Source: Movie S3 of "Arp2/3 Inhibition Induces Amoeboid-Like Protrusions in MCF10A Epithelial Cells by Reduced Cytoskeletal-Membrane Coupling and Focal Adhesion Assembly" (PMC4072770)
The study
The authors block the Arp2/3 complex, which builds branched actin networks, with drugs or siRNA in cultured human cells, mainly MCF10A breast epithelial cells, and study cell migration, spreading, edge protrusion and adhesion to the extracellular matrix.

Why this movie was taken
To follow adhesions live. The cells here are U2OS human osteosarcoma cells expressing GFP-paxillin (shown in grey; paxillin is a focal adhesion protein present at all stages of an adhesion's life), imaged by time-lapse confocal microscopy. Live-imaging coverslips were coated with fibronectin. Two panels side by side: left, untreated cells (labelled "Wildtype"); right, cells treated with 25 µM CK-869, an Arp2/3 inhibitor, for four hours before imaging. The printed clock (min:sec) runs from 00:00 to 24:30 over 50 frames, so about 30 s per frame if evenly spaced. Scale bar 20 µm.

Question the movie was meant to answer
How do paxillin-marked adhesions and the cell edge behave over time in untreated cells and in cells treated with the Arp2/3 inhibitor?

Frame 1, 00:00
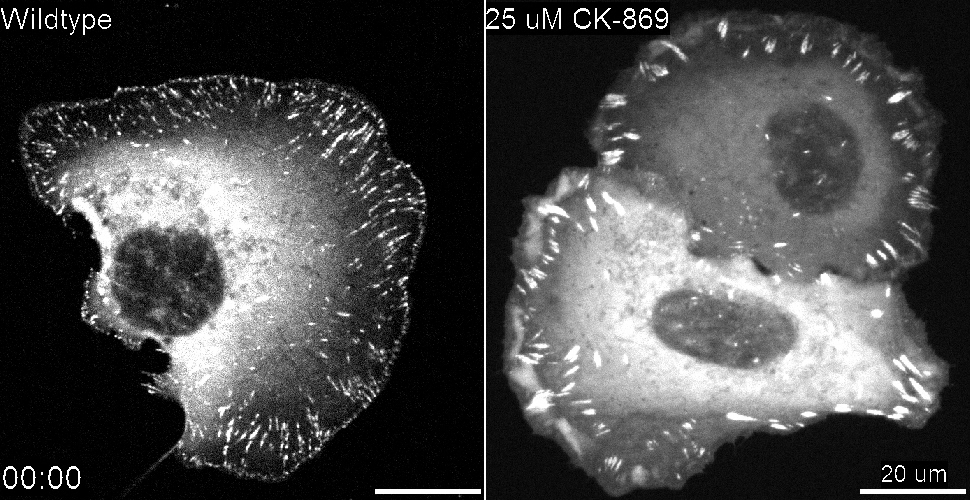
Each of these U2OS cells grips fibronectin through integrins, and paxillin joins the protein layer that couples those integrins to actin. In a typical crawling cell, Arp2/3-branched actin pushes the lamellipodium forward and small nascent adhesions form beneath it. Most soon disassemble, while some elongate and mature under pull from myosin-driven actin bundles. The experiment asks what becomes of the edge and the adhesions when CK-869 blocks branching.

The untreated cell already looks polarised. It has a broad, convex front, a nucleus close to the concave rear, and a thin trailing strand that is probably a retraction fibre. Fine paxillin dots line almost the whole convex margin, as expected of nascent adhesions, and behind them lie many slender adhesions pointing roughly radially, probably along the direction of actin pull.

The two treated cells, which touch each other, are still well spread after four hours in the drug, so they have not lost attachment. They carry fewer, thicker adhesions, set slightly behind an uneven rim that lacks the dense row of dots. The lower cell also has adhesions strung along a concave margin, probably anchoring a contractile actin bundle. Diffuse GFP-paxillin in the cytoplasm varies between cells, so expression level could contribute to adhesion size. Turnover and edge movement cannot be judged from one frame.

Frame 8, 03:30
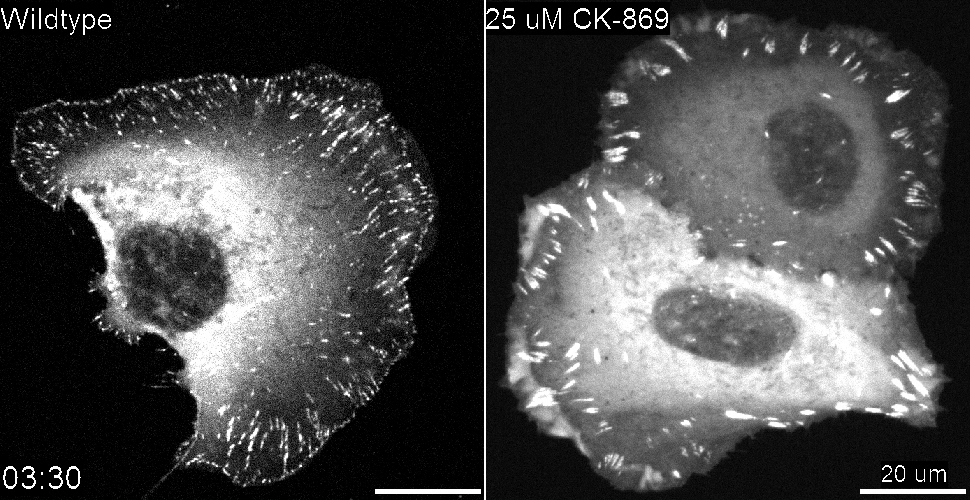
The untreated cell is crawling: part of its front advances as the rear lets go. Along the upper and middle front, thin lamellipodium pushes out and slips back from one frame to the next and nets about 1–3 µm, most near the top corner. At 03:30 a thin flap has just extended past the earlier adhesions, probably on Arp2/3-branched actin. Paxillin is still faint in it, suggesting that protrusion can run ahead of adhesion assembly. The lower front gains little or pulls back slightly.

At the rear, the small lobe beside the nucleus holds for most of the interval, then shrinks quickly near the end to a spiky remnant with paxillin dots at its tips. The neighbouring concave margin draws inward more gradually, and the nucleus shifts about a micrometre toward the front. Myosin contraction pulling against weakening adhesions would explain this, though myosin is not labelled.

The treated cells are not frozen. The upper cell's shoulder on the side away from its neighbour spreads outward by about 2.5 µm, up to 4 µm locally, while other rims only ruffle, so CK-869 has not abolished protrusion. Most large adhesions stay recognisable and nearly in place, so they appear longer-lived than the untreated dots, at least over 3.5 minutes.

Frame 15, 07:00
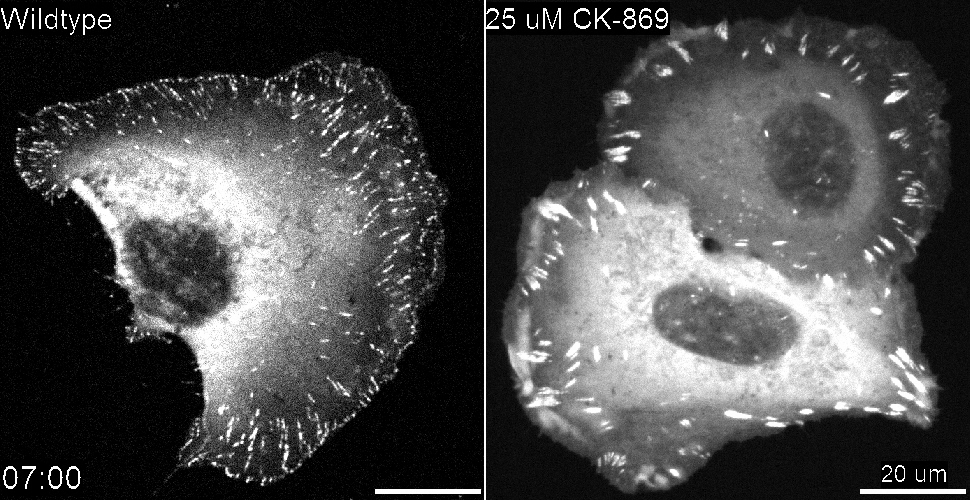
The untreated cell gains ground by repeated protrusion and withdrawal, and secures what it keeps. The paxillin-poor flap seen at 03:30 is pulled back by 04:00, leaving brighter, probably ruffled cytoplasm behind the rim, and the upper front then swings 2–3 µm out and back before settling 1–3 µm farther out. From about 05:00 the middle front bulges by up to 5–6 µm, and fine paxillin dots fill that new strip within roughly a minute. This supports protrusion leading adhesion, and suggests that ground is kept where adhesions form. The lower front gains little.

The rear keeps giving way. The remnant beside the nucleus draws in by several micrometres in small steps, still tipped with paxillin, while the neighbouring retraction fibres fade and the trailing strand shortens. The nucleus moves forward about a micrometre, probably pushed or pulled by actomyosin.

In the treated cells, nearly all the large adhesions keep their places, including those along the concave margin. The upper cell's shoulder holds its earlier gain, while other rims ruffle without advance. Arp2/3 complexes built with Arp3B resist CK-869 in vitro (PMC11316031), so residual branching could drive this; formins are another possibility, though this study's MCF10A cells still protruded with a formin inhibitor added. Where the two cells meet, the lower cell's border pulls back and a small dark gap, probably bare substrate, opens between them.

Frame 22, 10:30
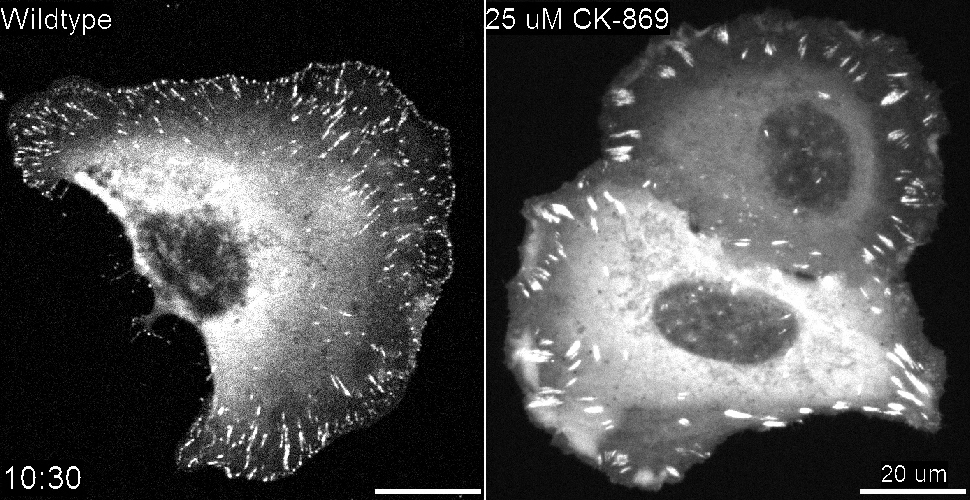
The untreated cell is now moving as a unit, its body following its front. The rear margin beside the nucleus withdraws about 4 µm, and the nucleus travels about 3 µm, its rear side farther than its front side, so its profile narrows by about 2 µm in this optical plane. The rear remnant keeps its paxillin-dotted tips nearly fixed while its neck narrows, and fine retraction fibres lengthen as the margin leaves attached points behind. This fits actomyosin pulling the cell body away from integrin sites that still hold, rather than all the rear adhesions releasing at once.

The convex front advances several micrometres between its top corner and middle, edged with fresh paxillin dots, while the corner itself pulls back slightly. The lower front, which gained little before, now spreads outward by 2–4 µm. In the last minute or so, a paxillin-poor lamellipodium spreads from the upper side lobe, so protrusion again precedes adhesion.

In the treated cells, most large adhesions persist in place, now past ten minutes. New ones also form: on the upper cell's flank, where the rim had pushed out, small paxillin dots elongate into streaks over several minutes, while the rim itself slips back about a micrometre. Adhesion assembly and growth therefore continue in the drug, though slowly and in few places. The gap between the cells closes and a slit opens farther along their contact, so the earlier opening was transient border remodelling.

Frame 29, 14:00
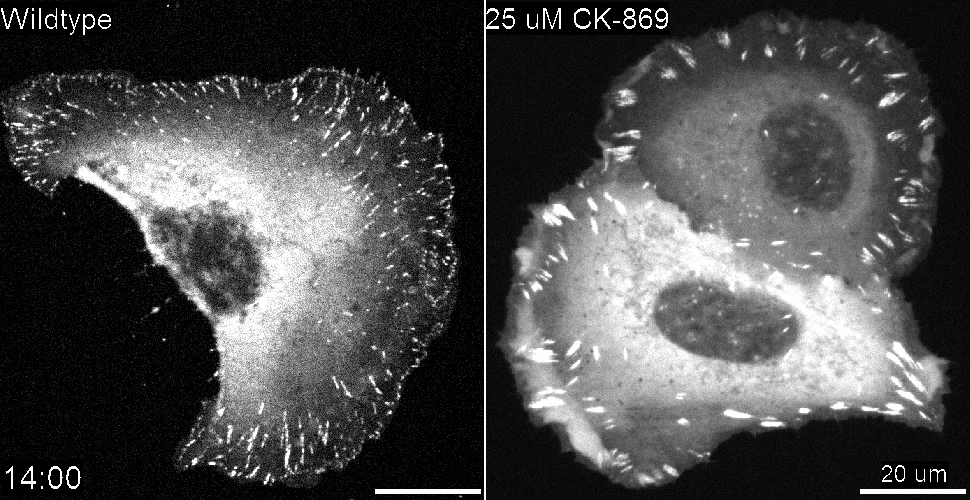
The untreated cell now finishes clearing its rear. The remnant beside the nucleus thins to a thread by about 13:00, and the margin behind it straightens into a smooth concave arc. A paxillin-rich speck stays outside, still linked by a faint fibre and drawn in only slightly, so some attachment or membrane outlasts the cell body's departure. The margin moves forward by more than 4 µm, probably under actomyosin tension. The nuclear side facing it moves as far but the opposite side only about 2 µm, so the nucleus narrows further, to about 16 µm across in this plane.

The lower front keeps advancing, by about 3 µm and up to 5 µm near its corner, while the front between the top corner and the middle gives back 1–2 µm. On the upper side lobe, the paxillin-poor lamellipodium seen at 10:30 fills with dots within a few minutes, another case of adhesions assembling after protrusion.

In the treated cells, most large adhesions still hold their places at 14 minutes, and the new adhesion on the upper cell's flank has grown into a streaked plaque of about 3 µm². The lower cell's outer rim bulges and thickens into probable ruffles while the upper cell's far rim draws in by 1–2 µm, giving no coordinated advance. The slit between them largely closes again.

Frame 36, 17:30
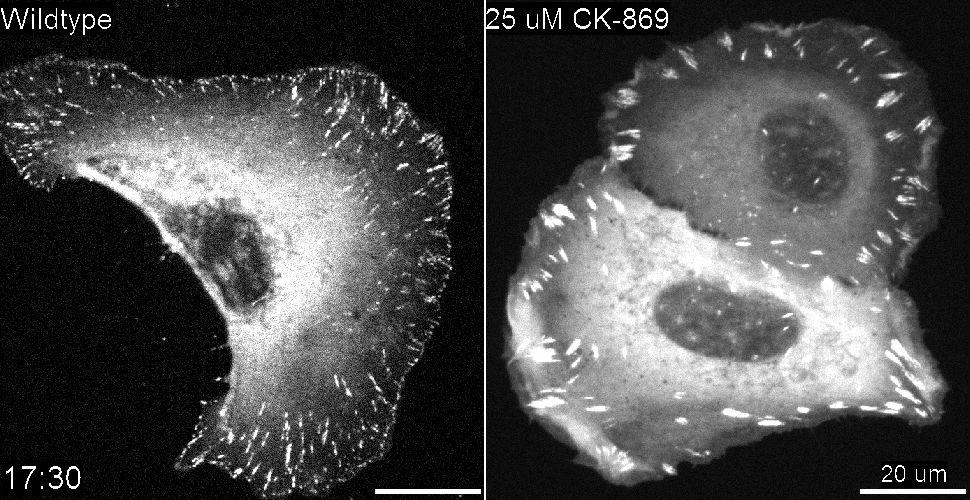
The untreated cell completes the release noted at 14:00: the paxillin-rich speck behind the nucleus is drawn in between about 14:30 and 16:00, so its last attachment or membrane link has probably given way under tension. A few short retraction fibres remain. The rear margin moves forward by roughly 2–4 µm and the nucleus follows, its rear side again travelling farther than its front side, leaving it narrower still and aligned with the concave edge. Actomyosin tension along that edge may squeeze the nucleus as it pushes it forward, although one optical plane cannot exclude that the nucleus is lifting away from the cell's base.

The front remains uneven. The upper side lobe extends about 3 µm and already carries paxillin dots at its rim, and the lower corner gains 2–3 µm, while the middle front withdraws 1–3 µm. Some adhesions behind that withdrawing edge look longer and more radial, consistent with maturation under pull.

In the treated cells, most large adhesions hold past 17 minutes, though a cluster at the upper cell's outer side thins as the rim there draws in. Rims on the opposite side of both cells draw back slightly, and small gaps reopen along their contact, again without net movement.

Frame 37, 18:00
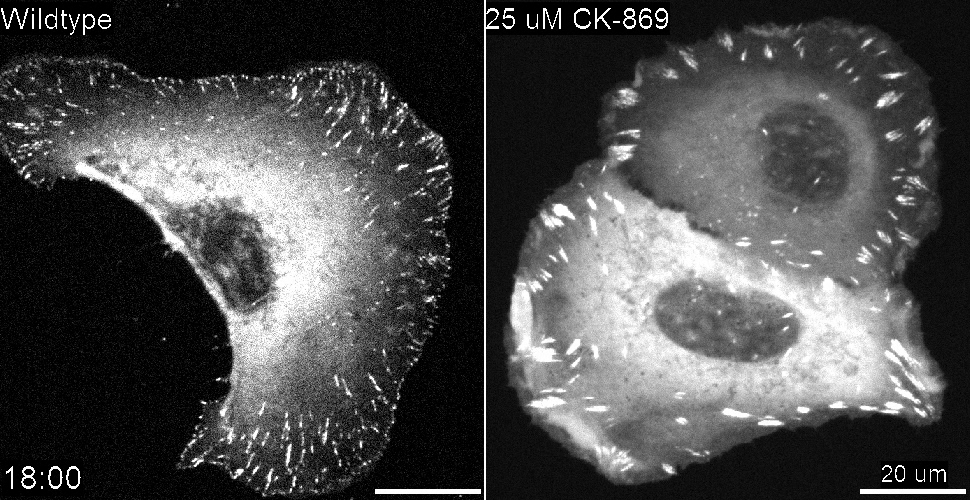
The untreated cell keeps creeping at its usual pace over these 30 seconds. Its concave margin moves forward by about a third of a micrometre, close to its recent rate of under a micrometre per minute, and the narrowed nucleus barely shifts, so the change looks small because the interval is short rather than because the cell has paused. The short retraction fibres beside the nucleus persist, though a small paxillin dot at one tip becomes fainter, possibly as its last adhesion proteins disperse. The slender adhesions behind the front mostly keep their places and orientation. That is expected, because even adhesions that turn over within minutes would change little in half a minute, so this interval cannot separate the two conditions by adhesion lifetime.

In the treated pair, the large adhesions also stay put. The clearest change is at the lower cell's outer rim, where the edge draws in slightly and diffuse paxillin signal gathers into a compact, thick fold. This is probably membrane and cytoplasm ruffling back rather than a new adhesion, and it shows again that the rim remains active without carrying the cell forward.

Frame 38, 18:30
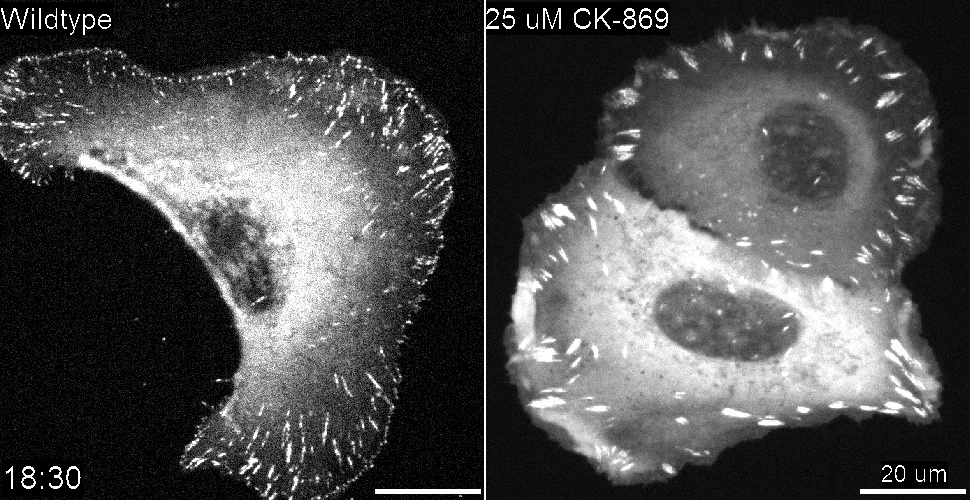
The untreated cell has probably moved on by several minutes rather than 30 seconds. Its outline changes about four times as much as in a typical step and its adhesion pattern is replaced as in 3–5 minutes of ordinary movement, while the treated pair changes no more than usual, so time is probably missing from the untreated recording alone and no speed can be read here. Over that gap the concave margin beside the nucleus has come forward about 2–3 µm and smoothed, and its short retraction fibres are reduced to faint specks, so those last rear links have largely let go. The nucleus is narrower, its rear side again having moved farther than its front. A small paxillin streak stays in place as the nucleus shifts over it, consistent with an adhesion on the cell's underside.

The front has split in its behaviour. The upper shoulder and the notch beside it extend 2–4 µm and the upper side lobe 1–2 µm, all edged with paxillin dots. The middle to lower front instead withdraws by 2–4 µm, giving back much of its earlier gain. Protrusion is thus being concentrated on the upper side, probably as contraction prevails lower down.

In the treated pair, large adhesions hold. The lower cell's thick outer fold loosens, supporting a ruffle rather than an adhesion.

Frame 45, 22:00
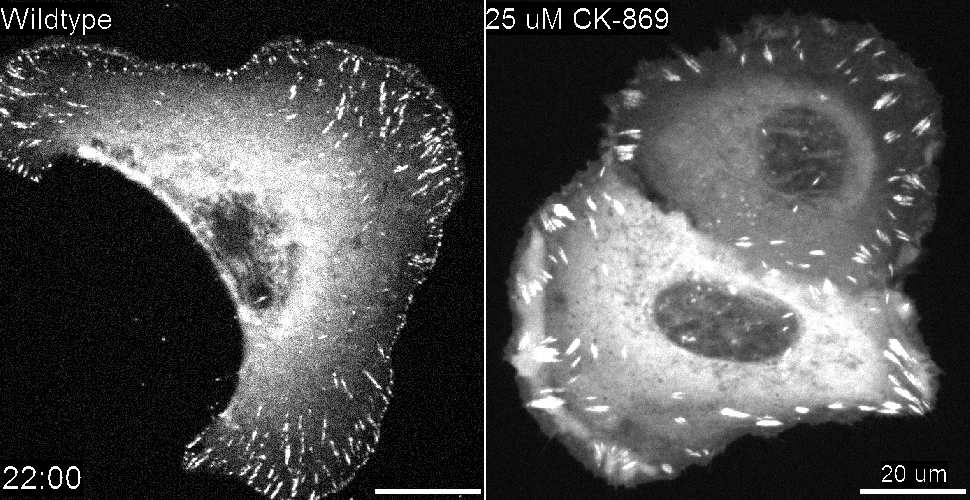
The untreated cell puts most of its movement into its front, showing that the two ends need not move in step. The concave rear margin slows, creeping 1–2 µm in three and a half minutes. The nucleus does not relax: its rear side is still carried forward while its frontward border holds, and just ahead of that border a faint paxillin-poor crescent begins to show, separated by a brighter strip. The paxillin streak beneath the nucleus stays put, strengthening the case for an underside adhesion.

The upper shoulder creeps 2–3 µm outward and the side lobe gains less, both edged with fine dots. Older adhesions behind the shoulder barely move, so new edge is added ahead of them, probably by Arp2/3-driven actin. The lower front retreats 1–2 µm over long radial adhesions, suggesting that contraction locally outweighs protrusion.

In the treated cells, most large adhesions persist past 22 minutes. The lower cell's outer fold spreads along its rim. The intercellular slit widens until about 20:00, then narrows, closing along the middle of the contact but staying open at its outer end. Streaks strengthen across the upper nucleus while a small adhesion beneath it stays sharp, so focus drift alone is a weaker explanation. In other U2OS cells, thin actomyosin bundles assemble under the nucleus (PMC7877910); paxillin along such bundles, or cytoplasm in grooves they press into the nucleus, could look like this.

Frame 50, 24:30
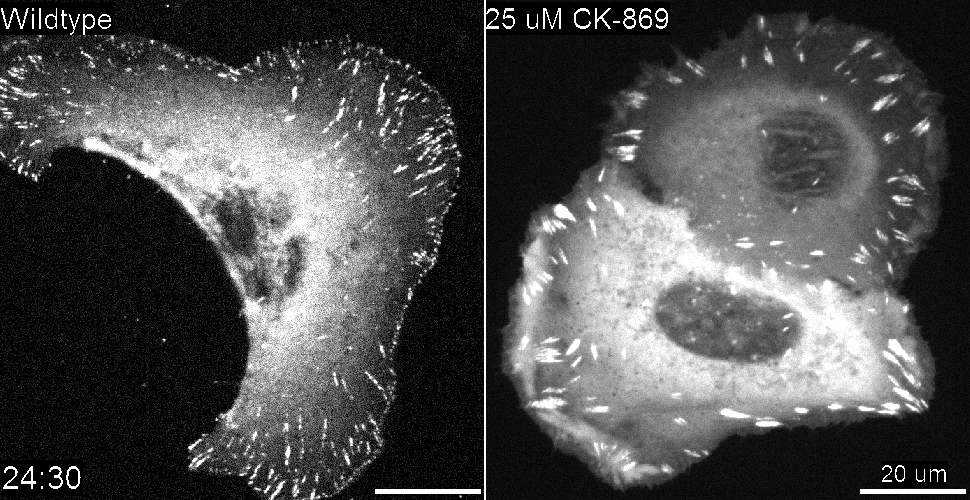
The untreated cell keeps remodelling its front, and its rear picks up again. The flank of the upper side lobe pushes about 2–4 µm into the notch beside the shoulder, ahead of an existing row of paxillin dots that stays behind. Fine dots then appear in the new strip within about a minute, again suggesting that protrusion leads adhesion. The shoulder and lower front barely advance, while the rear margin moves 1.5–2 µm in two and a half minutes, faster than in the interval before. The dark crescent on the nucleus's frontward side deepens into a distinct second lobe, with a brighter strip still between them, so it may be a nuclear fold or a paxillin-excluding organelle.

In the treated pair, most large adhesions last to 24:30, nearly unmoved in this interval. A few near the lower cell's outer rim shrink or fade and one on the upper cell's retracting side disappears, so they are long-lived rather than permanent. The lower cell's fold narrows and a contact gap reopens. Active rims without net advance fit a loss of productive Arp2/3-driven protrusion, but these few cells cannot establish the drug as the cause.

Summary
Crawling cells couple Arp2/3-driven protrusion at the front to integrin adhesions that form, bear actomyosin pull and then release. The untreated U2OS cell runs this cycle unevenly. At 03:30–07:00 its upper and middle front pushes out and slips back by micrometres within a minute, then keeps new strips that fill with fine paxillin dots. A side lobe repeats this around 10:30–14:00, so adhesions appear to consolidate ground after the edge takes it. The middle front gains about 8 µm by 14:00 and later gives much of it back.

The rear releases gradually, its remnant thinning to a thread by about 13:00 and freeing its last speck by 16:00. The rear margin beside the nucleus travels about 24 µm and the nucleus about 15 µm, while the front gains up to about 13 µm in places and almost nothing in others. The cell becomes a crescent, with adhesive lobes at both ends. Several minutes are probably missing from the untreated panel between 18:00 and 18:30.

The two CK-869 cells stay spread. Their rims ruffle and their contact gaps open and close. The upper cell spreads 2–4 µm at one shoulder and forms a few new adhesions there, but draws in up to about 5 µm on another side, so neither cell clearly migrates.

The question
In the untreated cell, fine paxillin dots line an advancing, retracting edge and appear in newly gained areas within about a minute. Half of its larger starting adhesions can be followed for about 11 minutes. In the treated cells, thick adhesions sit slightly behind an active but unproductive rim, and more than half of the larger ones last to the end. Most survivors slide inward by 1–3 µm; some fade, and new ones grow over several minutes. Compare 00:00, 07:00, 17:30 and 24:30.

The movie answers partly. It shows the contrast in behaviour clearly, but treated lifetimes exceed the recording, dense untreated adhesions are hard to follow singly, and the time gap spoils late untreated rates. One untreated cell is compared with two touching treated cells, with differing GFP-paxillin levels and no pre-drug record. CK-869 also spares Arp3B-containing complexes and has been reported to inhibit microtubule assembly (PMC11316031), so the drug's causal role through Arp2/3 is not established here.

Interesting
1. The untreated rear outruns the front directly opposite it, yet the visible footprint stays at 4,200–4,450 µm², so protrusion at the lobes and shoulder balances retraction. Membrane tension or actomyosin could couple the two ends. The balance is clear, although parts of the cell leave the field; its cause is uncertain. Label myosin II, then inhibit it locally or globally and compare rear and front speeds.

2. The untreated nucleus narrows against the concave rear from about 22 µm at the start to 14 µm by 17:30, and a second dark lobe appears on its frontward side by 24:30. Rear tension could squeeze or fold it, but in one optical plane it could also be lifting, and an organelle could exclude paxillin. I am fairly sure of the narrowing, unsure of the lobe. Image DNA and lamin in z-stacks while cutting the rear edge with a laser.

3. Streaks build up across the upper treated cell's nucleus from about 17:00 and are clear by 21:00, while adhesions stay in focus. They could be actomyosin bundles, which assemble under U2OS nuclei (PMC7877910), or grooves holding cytoplasm. Streaks also cross the untreated nucleus around 08:00–16:00, so they need not reflect the drug. Confidence in their identity is low. Co-image F-actin and lamin in z-stacks, with untreated controls.

